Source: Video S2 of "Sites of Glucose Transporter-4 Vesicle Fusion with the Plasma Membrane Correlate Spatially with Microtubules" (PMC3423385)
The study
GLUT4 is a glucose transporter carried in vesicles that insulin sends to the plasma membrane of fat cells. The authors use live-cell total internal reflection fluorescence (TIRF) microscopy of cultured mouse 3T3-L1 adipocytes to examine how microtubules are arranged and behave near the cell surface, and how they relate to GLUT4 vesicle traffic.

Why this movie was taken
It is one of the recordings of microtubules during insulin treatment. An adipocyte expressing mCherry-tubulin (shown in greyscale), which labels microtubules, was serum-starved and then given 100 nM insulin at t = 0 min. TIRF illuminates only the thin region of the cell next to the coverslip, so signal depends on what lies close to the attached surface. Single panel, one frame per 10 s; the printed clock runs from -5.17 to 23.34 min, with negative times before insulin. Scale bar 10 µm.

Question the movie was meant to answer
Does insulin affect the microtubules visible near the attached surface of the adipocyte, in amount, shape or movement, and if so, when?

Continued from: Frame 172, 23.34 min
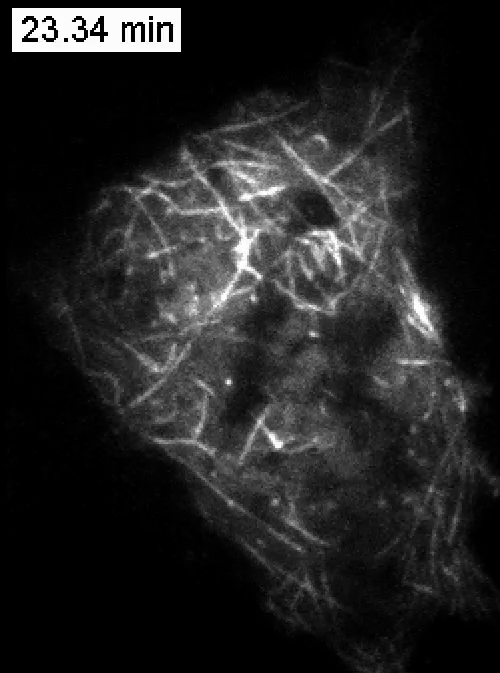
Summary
Microtubules grow and shrink at their ends, are bent by forces, and provide tracks for motors; near the adipocyte's membrane they probably help distribute GLUT4 vesicles. In the basal state (-5.17 to 0 min), this cell kept a sparse but mobile surface array: filaments curled and disappeared, with a low point around -4 to -2 min, and long ones returned from about -1 min, before insulin. From 2 to 4.67 min after insulin, microtubules redistributed and curled strongly, with only a modest gain in total length. From about 5 min, more and longer filaments occupied the cell, at about one and a half to two times the pre-insulin average, and the upper array became dense and crossing by 11.50–12.17 min. The left-central region filled in from about 10 min and the lower cell gained further from about 14.50 min. Total length peaked at 18–20 min, about two to three times the pre-insulin average, and stayed high. Long tracks then linked the array to the edges, notably a strand that advanced from 17.00 min, reached the lower-left margin by about 18.17 min and persisted to 23.34 min. Individual filaments kept being replaced, buckled and straightened throughout, so density was maintained by exchange, through growth, sliding or movement into and out of the illuminated layer.

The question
The movie answers this partly. Surface-near microtubules are more abundant after insulin: compare -5.17 min with 12.17, 17.84 and 23.34 min. The rise is gradual: it begins before insulin, is modest until about 4.67 min, is clear from about 5 min, and continues to 18–20 min. Overall brightness shows no lasting change of this size, so the gain is in filaments rather than in general signal. Shape changes too: tight curls are prominent at 4.67 min, and long crossing filaments later, but bending occurs before insulin and continues to the end. Movement is present throughout, and no change in its rate was measured. A second adipocyte in the same study, with microtubules marked by a different label (EMTB), also gains filament length slowly after insulin, by about a fifth at 18–20 min, and earlier studies reported more microtubule polymerization or density after insulin in 3T3-L1 adipocytes (PMC10171867). The pre-insulin rise, a focus shift and the lack of an untreated control still prevent firm attribution from this cell alone. TIRF also cannot separate new polymer from microtubules or membrane moving closer to the glass.

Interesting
1. Filaments form loops and hairpins, then straighten (4.67 and 17.84 min; straightened strand, 22.67 min). Motors may push partly anchored microtubules. In a companion recording of an adipocyte in low-dose nocodazole, strongly curved filaments remain and change shape as the array thins, which would fit motors more than growth. Reversible bending is well supported; its cause is a guess. Acute kinesin or dynein inhibition, with tubulin speckles to distinguish sliding from growth, would test it.

2. Filament ends advance inward from the margins (11.67–12.17 and 14.17–15.00 min, roughly 8 µm/min), while the long strand advances outward. The array may have mixed polarity, which would let one motor carry vesicles in either direction. I am moderately confident of the advances, less so of polarity. EB1 or EB3 comets imaged alongside tubulin would show it.

3. Two junctions outlast the filaments that meet there: one below the large dark spot stays in place from about 9.2 to 15.5 min, and one beside the central dark area lasts from 15.67 min to the end. Others, such as the star at 13.50 min, come apart within a minute. The lasting ones could be crosslinked crossings, cortical anchors or non-centrosomal nucleation sites. Their persistence is fairly clear; their nature is unknown. Labelling γ-tubulin, CAMSAP and CLASP, and following regrowth after nocodazole washout, would distinguish these.

